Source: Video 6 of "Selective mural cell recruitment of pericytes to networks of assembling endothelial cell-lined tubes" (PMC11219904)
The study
The authors compare two human mural cell types, brain vascular pericytes and coronary artery smooth muscle cells (CASMCs), co-cultured with human endothelial cells in 3D collagen gels, in serum-free medium with SCF, IL-3, SDF-1α, FGF-2 and insulin (a vessel network assembly assay).

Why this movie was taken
It is one of four movies (S5–S8) of co-cultures whose endothelial cells were pre-treated (primed) with VEGF for 16 h before being mixed with mural cells in the gel. The endothelial cells are most likely from human umbilical vein. The file has no caption or label; from the order of the movies the mural cells are probably pericytes, but CASMCs cannot be excluded. Green is GFP in the mural cells; endothelial cells carry no fluorescent label and are seen only in the grey transmitted-light image. Single panel, ×10 objective, one image every 10 min, stated as 0 to 72 h; no printed clock or scale bar.

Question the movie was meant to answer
How do the green mural cells and the unlabelled endothelial cells behave over time, and where are they relative to each other?

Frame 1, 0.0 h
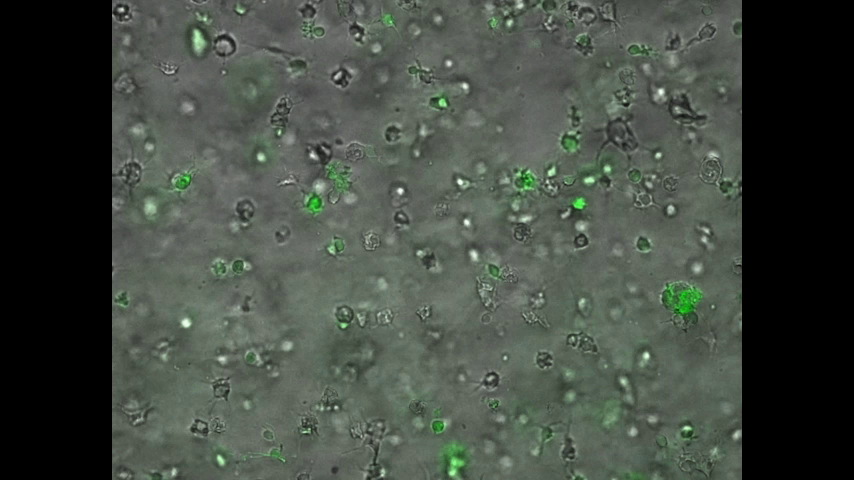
This is a vessel-building system at its starting point: human endothelial cells and GFP-labelled mural cells (probably pericytes) mixed as single cells in a 3D collagen gel. In comparable assays, endothelial cells bind collagen through integrin α2β1, signal through Cdc42 and Rac, and use MT1-MMP to clear matrix. They form and fuse vacuoles into lumens and join into tubes lying in matrix tunnels. Endothelial PDGF-BB and HB-EGF then recruit mural cells, which crawl along the tubes and promote basement membrane deposition. SCF, IL-3, SDF-1α, FGF-2 and insulin support this without serum, and VEGF priming is known to make endothelial cells more responsive to these factors. The movie asks how the two populations come to lie relative to each other.

No network exists yet. Most cells of both types are separate and rounded, but many already bear short spikes and a few have long, thin processes, so they are adhering to and probing the collagen. Some unlabelled cells, presumably endothelial, contain clear, ring-like compartments that could be early vacuoles. GFP-positive cells are scattered, mostly compact and unequal in brightness. A few touch unlabelled cells, and one large GFP-positive body, probably a clump, abuts smaller cells; these contacts may simply reflect mixing rather than recruitment.

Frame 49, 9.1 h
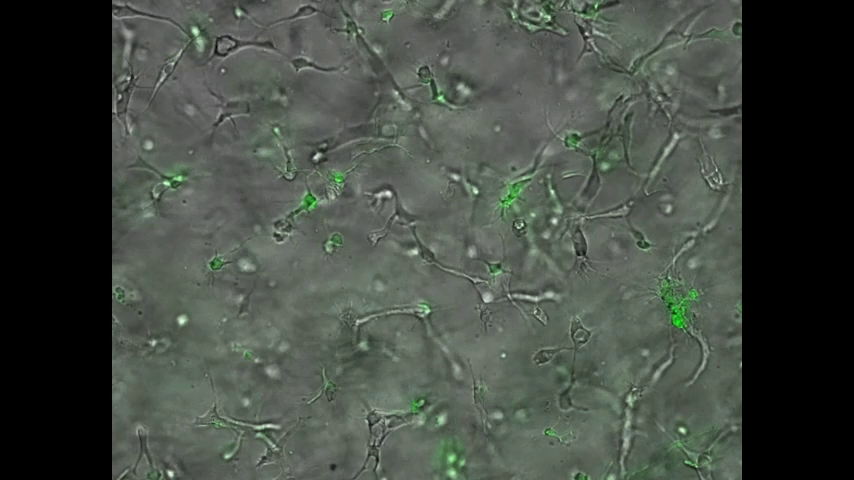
The endothelial cells are now assembling into cords, and the mural cells are beginning to associate with them. Little changes for the first 1.5 h. By 3 h many unlabelled cells have elongated, and from about 4.6 h they join end to end, giving branched, multicellular strands by 9.1 h. This timing fits integrin-based traction and Cdc42/Rac-driven protrusion, with MT1-MMP probably clearing the collagen. Some strands have smooth, parallel edges that suggest early tubes or matrix tunnels, but open lumens cannot be confirmed here.

Mural cells reach the strands in two ways. On one central strand, GFP signal first lies near one end, then along its sides, and finally at its bend, as if a mural cell crawled along it. In comparable gels, endothelial PDGF-BB, PDGF-DD and endothelin-1 drive such invasion, whereas HB-EGF mainly supports pericyte proliferation (PMC9441561), so the same factors could be acting here. Nearby, another GFP-positive cell barely moves while unlabelled cells build a junction around it. The large GFP-positive clump loosens, sends out fine protrusions and adjoins unlabelled strands. Many mural cells remain compact, so coverage is still patchy.

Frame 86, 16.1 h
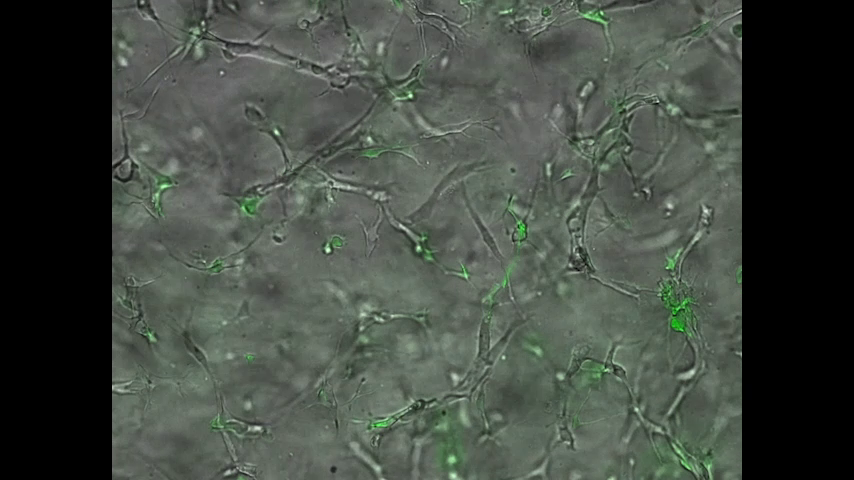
The endothelial cells are now linking separate cords into longer, branched networks, while still breaking and rerouting connections. A new branch grows down from the central junction and joins a lower cord by about 13 h, and upper cells merge into a long multicellular cord. On the right, one thick strand contains clear compartments, possibly fusing vacuoles or an early lumen, and extends a branch to the GFP-positive clump.

The mural cells are more elongated, use these strands as tracks and briefly bridge a gap between them. GFP reaches the free end of the central side branch at about 12.5 h, lines it by 13.7 h and is at the junction by 14.4 h. Another GFP-positive cell already sat beside that junction, so one cell crawling in or two cells meeting are both possible. By then the opposite arm has lost its link to the neighbouring cord. GFP extends out from the junction into this gap, and at 15.2 h the arm is continuous again and lined with GFP, so a mural process probably bridged the broken endothelial link. By 16.0 h the bridge has parted, leaving GFP both at the arm's tip and at the junction, and the side branch has shrunk to a thread. Mural traction may contribute, but endothelial retraction could also explain this. Some mural cells stay round and apart, so recruitment remains uneven.

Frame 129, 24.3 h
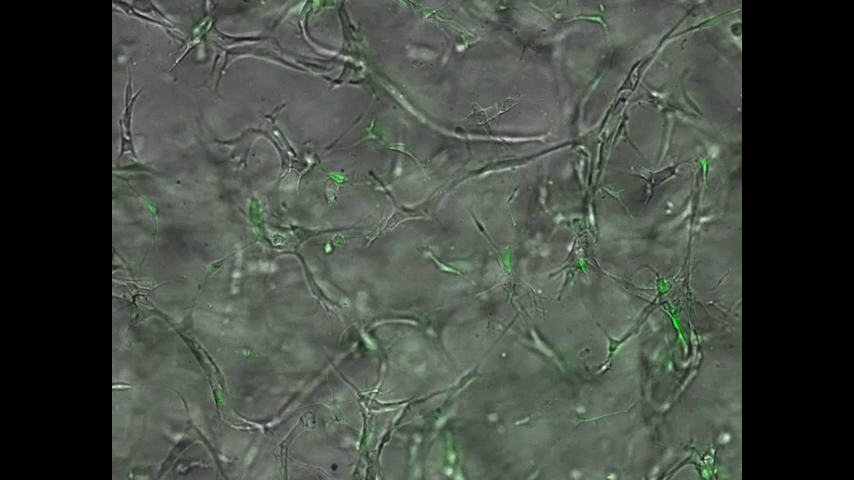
The endothelial cells are now joining local cords into longer, thicker, curved strands, although links still fail and are rebuilt. An upper cord elongates toward the right-hand strand and almost reaches it, while a second branch from the centre does join it, making that strand a hub. On the left, another cord becomes continuous with the central arch. Its smooth paired edges fit tubes or matrix tunnels, but open lumens remain unproven.

In the lower centre, a forked cord becomes one thick strand by 17.5 h, then splits by 18.6 h, probably through contractile pull exceeding adhesion. Its upper piece touches the right-hand strand by 19.6 h and shortens into it by 20.7 h, while the lower piece withdraws. Two mural cells enter the gap. A bright one moves down from above by 18.2 h and stays as a spindle, with a long fine process below it. A weaker one slides along a fine process and by 24.3 h lies in a thin link toward the lower cord. They may be guiding reconnection or simply using a remaining matrix track.

Beside the clump, a small mural cell climbs the strand above it from about 21 h and is at its far end by 24 h, most simply by crawling. The clump itself stretches the opposite way after 21.7 h, so it may be starting to disperse. Coverage remains patchy, with long stretches lacking obvious GFP.

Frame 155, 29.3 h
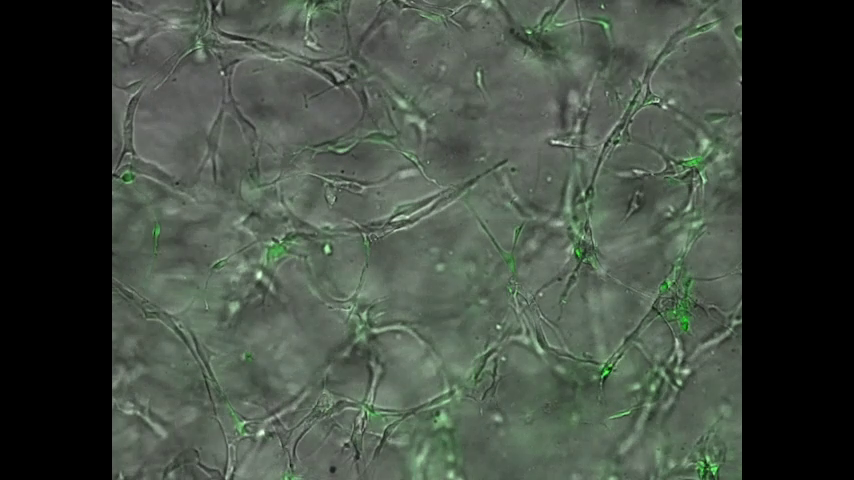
The endothelial cells are rewiring the network, gaining links on the left and below while losing them at the right-hand hub. By 26.0 h the central strand runs unbroken from a left-hand GFP-positive cell to the hub. Between 27.5 and 28.5 h its hub end lets go and draws back, and the upper cord's connection is lost too. No obvious GFP marks the free tip, so endothelial contraction outpulling adhesion is the simplest explanation, though mural traction elsewhere could contribute.

Below, the forked cord beneath the spindle mural cell lengthens and joins the lower right cord by about 28.5 h, with a bright GFP-positive cell at the joint from 26.0 h, perhaps bridging or stabilising it.

The left-hand mural cell compacts by 27.5 h, then spreads again at the strand's end, while a neighbouring spindle shortens and re-extends its processes, so mural cells probe repeatedly. The clump's extension shortens by 26.8 h, which weakens my earlier suggestion that it was dispersing.

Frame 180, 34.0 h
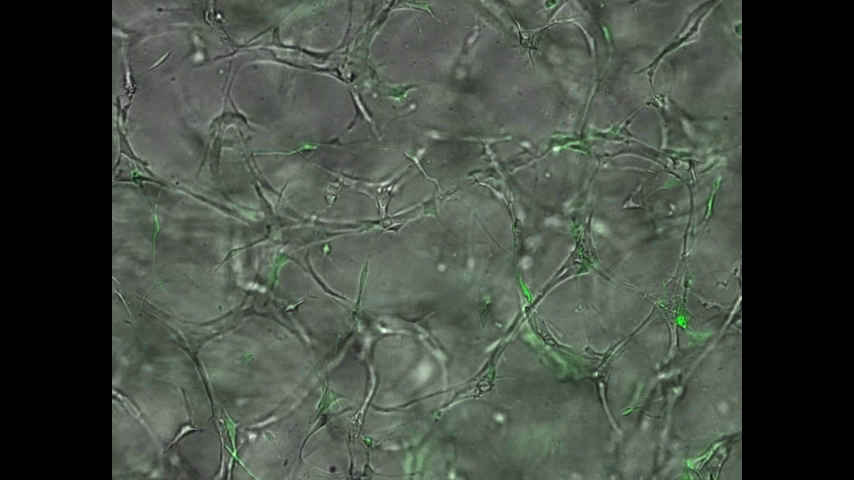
The endothelial cells are closing open branches into loops and re-bridging the hub, while another link weakens. On the left, a branch below the central strand grows toward the long diagonal cord and meets it by about 32.5 h, making a broad Y-junction that persists. A GFP-positive mural cell beside its base stretches from the strand toward this branch, but unlabelled cells lead the outgrowth, so it is more likely following or anchoring than guiding. The upper-left cord also reaches the central junction.

On the right, the lower end of the hub strand sends a branch to the forked cord by about 31.5 h, and it then thickens beside the spindle mural cell, while the strand above that end loses continuity by about 33.6 h. The central strand's freed arm grows back toward the hub from about 32.3 h and reaches it by 33.1–33.4 h as a thin bridge, so that loss was reversible. GFP-positive mural cells line the hub side of the gap and may help, though the advancing tip itself shows little GFP.

The bright mural cell at the lower joint dims from about 31 h and is faint by 33.2 h, while blurred GFP strengthens along the adjoining cord, so it probably crawled away or left the focal plane. The joint survives, so a steady mural hold there may not be needed. Coverage remains patchy.

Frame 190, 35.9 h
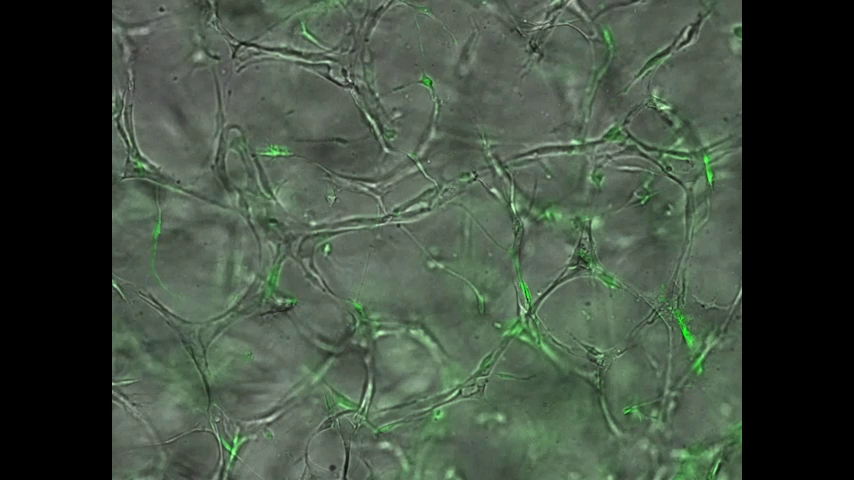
The endothelial cells are reinforcing the new bridge at the right-hand hub. The thin thread present at 34.0 h thickens from about 34.6 h, and by 35.9 h one continuous cord runs from the central strand to the hub, probably as cells add along the first contact. Above it, the upper-left cord lengthens slightly and its free end comes to touch the central branches by 35.9 h. In the right-hand loop, a presumably endothelial cell with clear compartments slides along the lower arc to its branch point, suggesting that endothelial cells also migrate within existing strands.

Mural cells keep redistributing. GFP at the forked cord's apex extends along its link toward the clump from about 35.0 h, while the clump stretches into a long spindle, reviving the possibility of dispersal. GFP also gathers at the loop's lower-left joint, although some may have come into focus. A mural spindle shortens into the lower central junction, its thin process still trailing. Mural cells probably grip several junctions, and GFP flanks the hub end of the bridge as it thickens, but no frame shows which cell pulled it closed.

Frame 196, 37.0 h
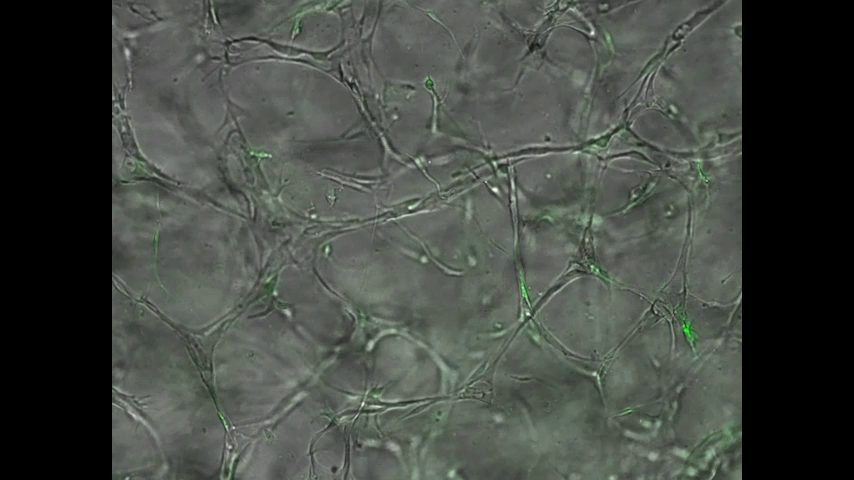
The endothelial cells are consolidating the right-hand network under tension, while links near the centre are shifted and thinned. The central strand's repair to the hub holds. The side strand carrying the spindle mural cell loses its bend and pulls straight against the central strand. From about 36.5 h a thin link becomes clear between the hub and the forked cord's apex, partly restoring the strand lost there, and the upper-right cord becomes thicker where it meets the hub. Near the centre, the GFP-tipped side branch separates from the arch below and appears to connect rightward instead. The strand joining the lower central junction to the lower cord thins to a thread by 37.0 h without clearly breaking, as if stretched or losing cell material.

A compact GFP-positive cell below the hub stretches into a spindle between 36.1 and 36.9 h, probably probing or crawling along matrix. GFP then dims field-wide, background included, so this is probably an imaging change, not mural cell loss.

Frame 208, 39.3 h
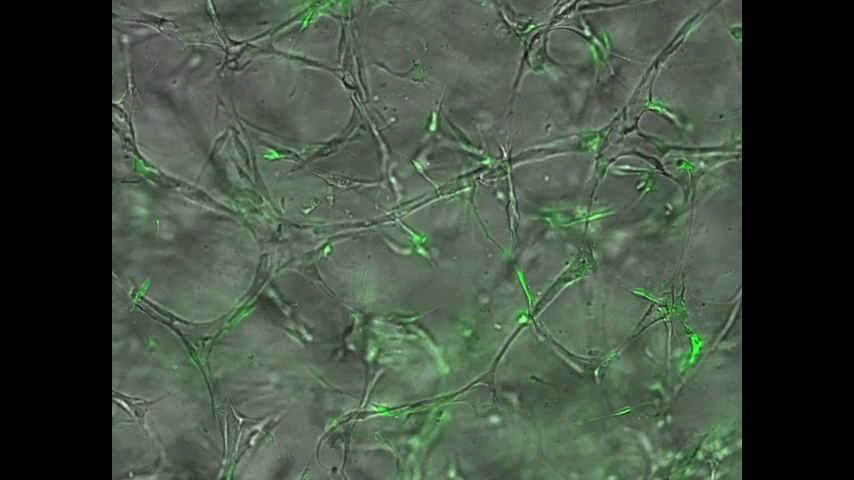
The endothelial cells are swapping connections again, and mural cells are now found at more of the new joints. A thin process grows down from the upper-right cluster and reaches the central strand by about 38.6 h. The GFP-tipped side branch draws in toward that strand and becomes an angular link, with GFP at its apex and base. Below, the thread between the lower central junction and the lower cord thickens again by 37.8 h, so that link survived, while the long diagonal cord to its left gives way and retracts by 38.9 h.

On the right, the forked cord's apex separates from the clump around 38.2–38.6 h. GFP leaves the gap and concentrates beside the clump, so a bridging mural process probably let go or was pulled back, opening that loop.

A weakly GFP-positive swelling passes along a fine process, which meets the side strand just above the spindle mural cell by 38.2 h, suggesting mural arrival. The spindle stays put, perhaps anchoring there. GFP's field-wide recovery supports the earlier dimming being an imaging change and makes coverage gains hard to judge.

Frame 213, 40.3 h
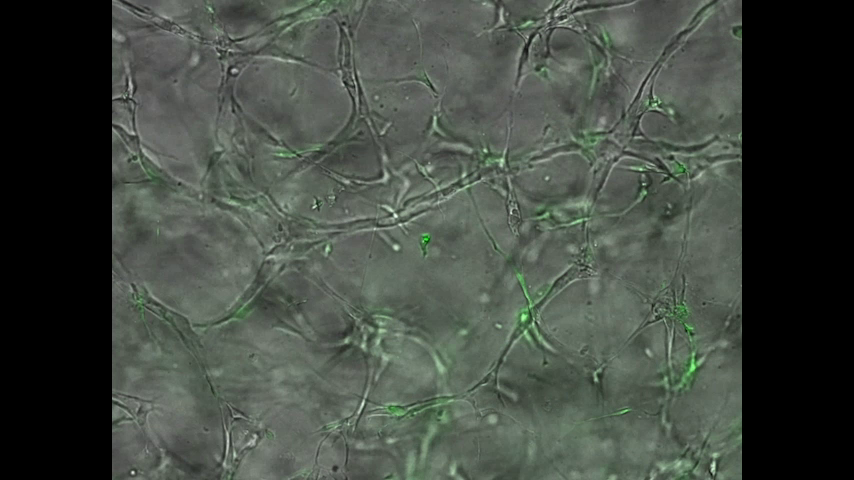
The endothelial cells are pruning links around the spindle mural cell, while the main central strand and the hub hold. A vacuole-bearing cell on the thicker side arm keeps a fine tether toward the spindle until about 39.7 h, then loses it and ends bluntly above. The thin neighbouring process still reaches the spindle. The lower arm of the right-hand loop parts by about 39.9 h and recoils toward the spindle's junction, opening the loop. Its speed fits release of stored tension, though MT1-MMP weakening of the matrix hold is possible.

GFP signal moves from the spindle's shaft into this junction despite field-wide dimming, so mural cells are probably gathering there. This supports anchoring at the junction, but mural cells did not secure every arm.

Below the central strand, a mural cell at a side branch's tip rounds up by 39.5 h. The branch then withdraws, stranding the cell in the gel by 40.3 h, so mural contact can fail too.

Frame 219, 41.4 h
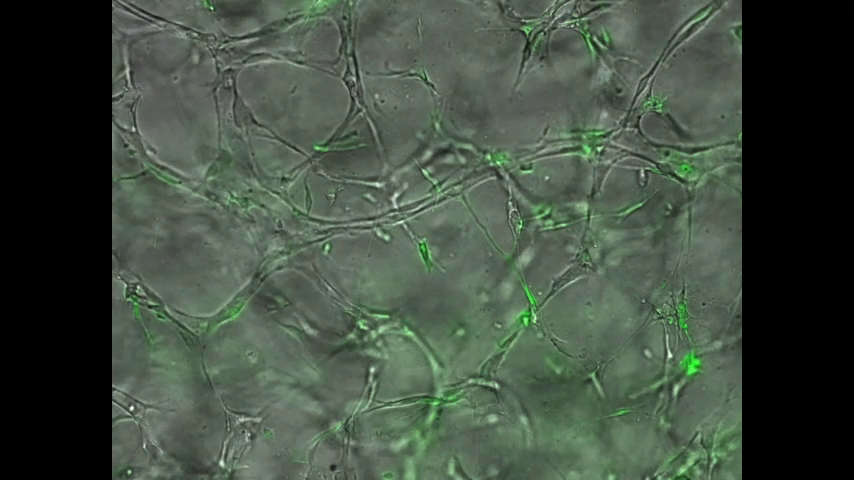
The endothelial cells are rebuilding several links they had just lost, and mural cells respread where contact returns. A fine process from the central strand reaches the stranded mural cell at about 40.7 h. By 41.0 h that compact cell has stretched into a forked spindle, so its stranding was reversible. Renewed adhesion and tension probably drove this, though the mural cell may have helped pull the process in.

The vacuole-bearing cell's blunt tip extends a new tether by 40.8 h, which curves into the process above the mural spindle by 41.0 h. GFP lies beside the vacuole-bearing cell at 41.4 h, suggesting mural contact. At the spindle's junction, a thin arm grows back toward the broken loop but has not clearly closed it.

Meanwhile the slender upper-right link to the central strand is lost from about 40.7 h, and the right-hand clump compacts again. On the lower cord, GFP appears to spread toward the branch point, but mostly in step with field-wide brightening, so crawling there is possible but not established, and overall coverage cannot be judged.

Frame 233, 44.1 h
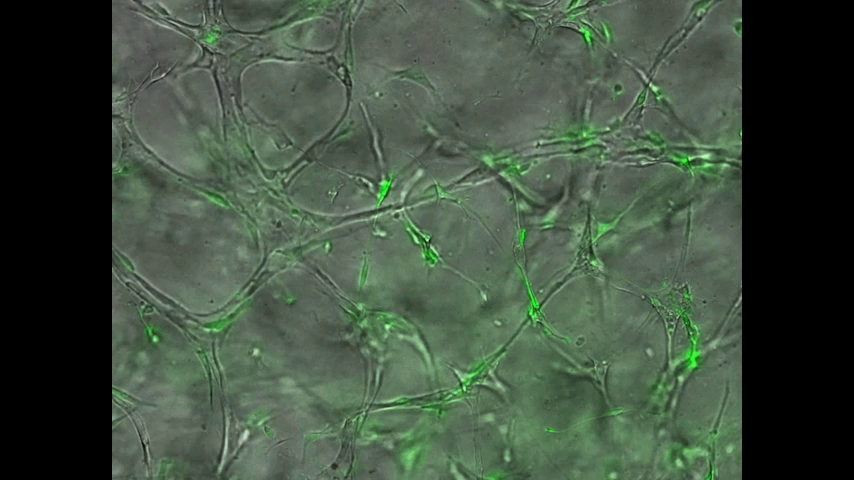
The endothelial cells are now turning tentative links into load-bearing ones, with mural cells settling along them. The thin arm from the spindle's junction reaches the lower-right cells by about 42.4 h, re-closing the loop I could not call closed before. GFP follows along its base only by 44.1 h, so mural coverage appears to trail this link. On the lower left, a thread becomes a thicker, paired-edged cord from about 42.7 h, probably by cells adding along it.

The vacuole-bearing cell slides toward the spindle and narrows while GFP stretches along its flank, consistent with joint movement. The once-stranded mural cell stays put as a fine process with little or no GFP grows beyond it, probably an endothelial sprout, though a dim mural process is possible.

Upper left, the loop rounds up as its strand toward the central strand loses its upper attachment by 44.1 h; bright GFP at that strand's lower end did not prevent this.

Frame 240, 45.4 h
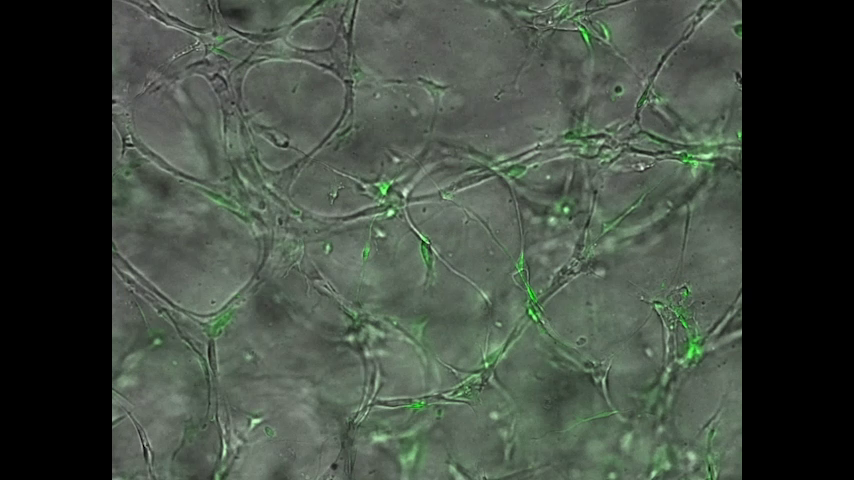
The endothelial cells are extending new branches across the central gap while abandoning failed ones. The fine process beyond the once-stranded mural cell becomes smoother and more distinct, and spikes rise from the lower cord toward its tip, though no join is clear. By 44.8 h much of that mural cell's body and tail hang away from the process, which runs on without obvious GFP. This supports an endothelial sprout over a dim mural process. The lower cord also grows an arm toward the lower central junction.

The vacuole-bearing cell keeps sliding toward the spindle. Its clear compartment and the GFP above it descend together as the mural shaft shortens, so mural contraction or repositioning probably accompanies endothelial migration.

The upper-left strand that lost its attachment shortens toward its base by 44.8 h, and its GFP-positive cell compacts, consistent with tension release. Right of the spindle, a fine tether toward the clump is no longer clear by 45.4 h.

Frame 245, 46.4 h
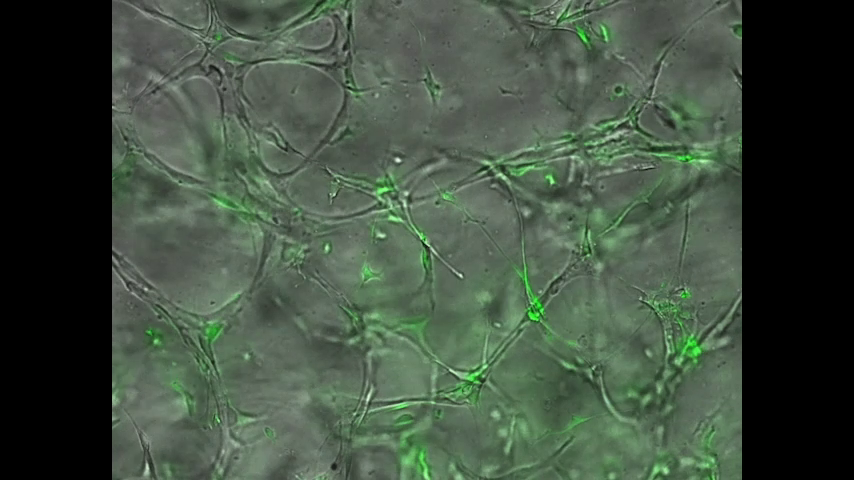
The endothelial sprout makes a brief bridge across the central gap, then loses it, so contact alone did not secure the link. From about 45.6 to 46.0 h a thin thread appears to join its tip to the spike from the lower cord. By 46.2 h the thread is gone, and the sprout draws back with a short, blunt tip by 46.4 h while the spike remains. Such rapid recoil fits contractile tension outpulling a young adhesion. The GFP-positive cell at the sprout's flank stays put, so mural attachment nearby did not prevent the loss.

At the spindle's junction, the swelling above slides down and is no longer distinct by 46.4 h. The two strands there draw together into a narrow, GFP-lined taper. A mural process also reaches out along the lower-right arm from 46.2 h, suggesting that mural cells are anchoring here and extending coverage.

Left of the sprout, a slender mural cell loses its thread to the central strand and contracts into a compact star. GFP also strengthens at the lower branch point, but simultaneous field-wide brightening makes true accumulation uncertain.

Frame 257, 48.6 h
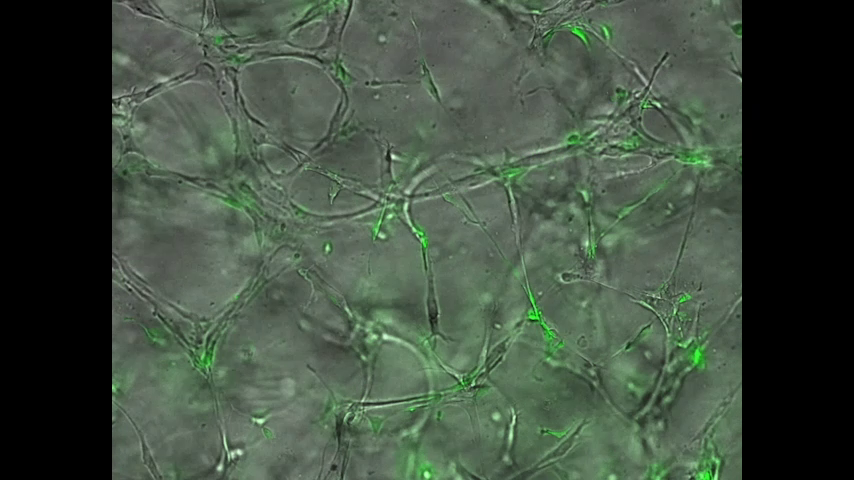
The endothelial cells reroute the failed central sprout instead of rebuilding it. The blunt branch withdraws completely by 46.9 h, while an unlabelled process beside the GFP-positive cell lengthens and thickens downward, then sends spikes to the lower cord by 48.6 h, without a secure join. What I called that mural cell's hanging tail was therefore probably partly endothelial. GFP stays at its upper flank while unlabelled material leads, so the mural cell may anchor the sprout but is not at its tip.

Between 46.7 and 47.1 h, the spindle junction's upper-right arm breaks and its rounded end draws back to the forked cord's apex, from which a fine thread then runs to the clump. Bright mural contact did not hold it, as expected if contraction overcame adhesion. A separate GFP-positive cell appears below and joins the junction's GFP by about 48.1 h, supporting mural gathering there.

The compact star respreads from 46.9 h, and GFP links its position to the central junction by 48.1 h, suggesting mural re-recruitment. The upper-right strand lets go of its far end at about 47.9 h and shortens to a stub by 48.6 h, so tension still prunes the network within an hour.

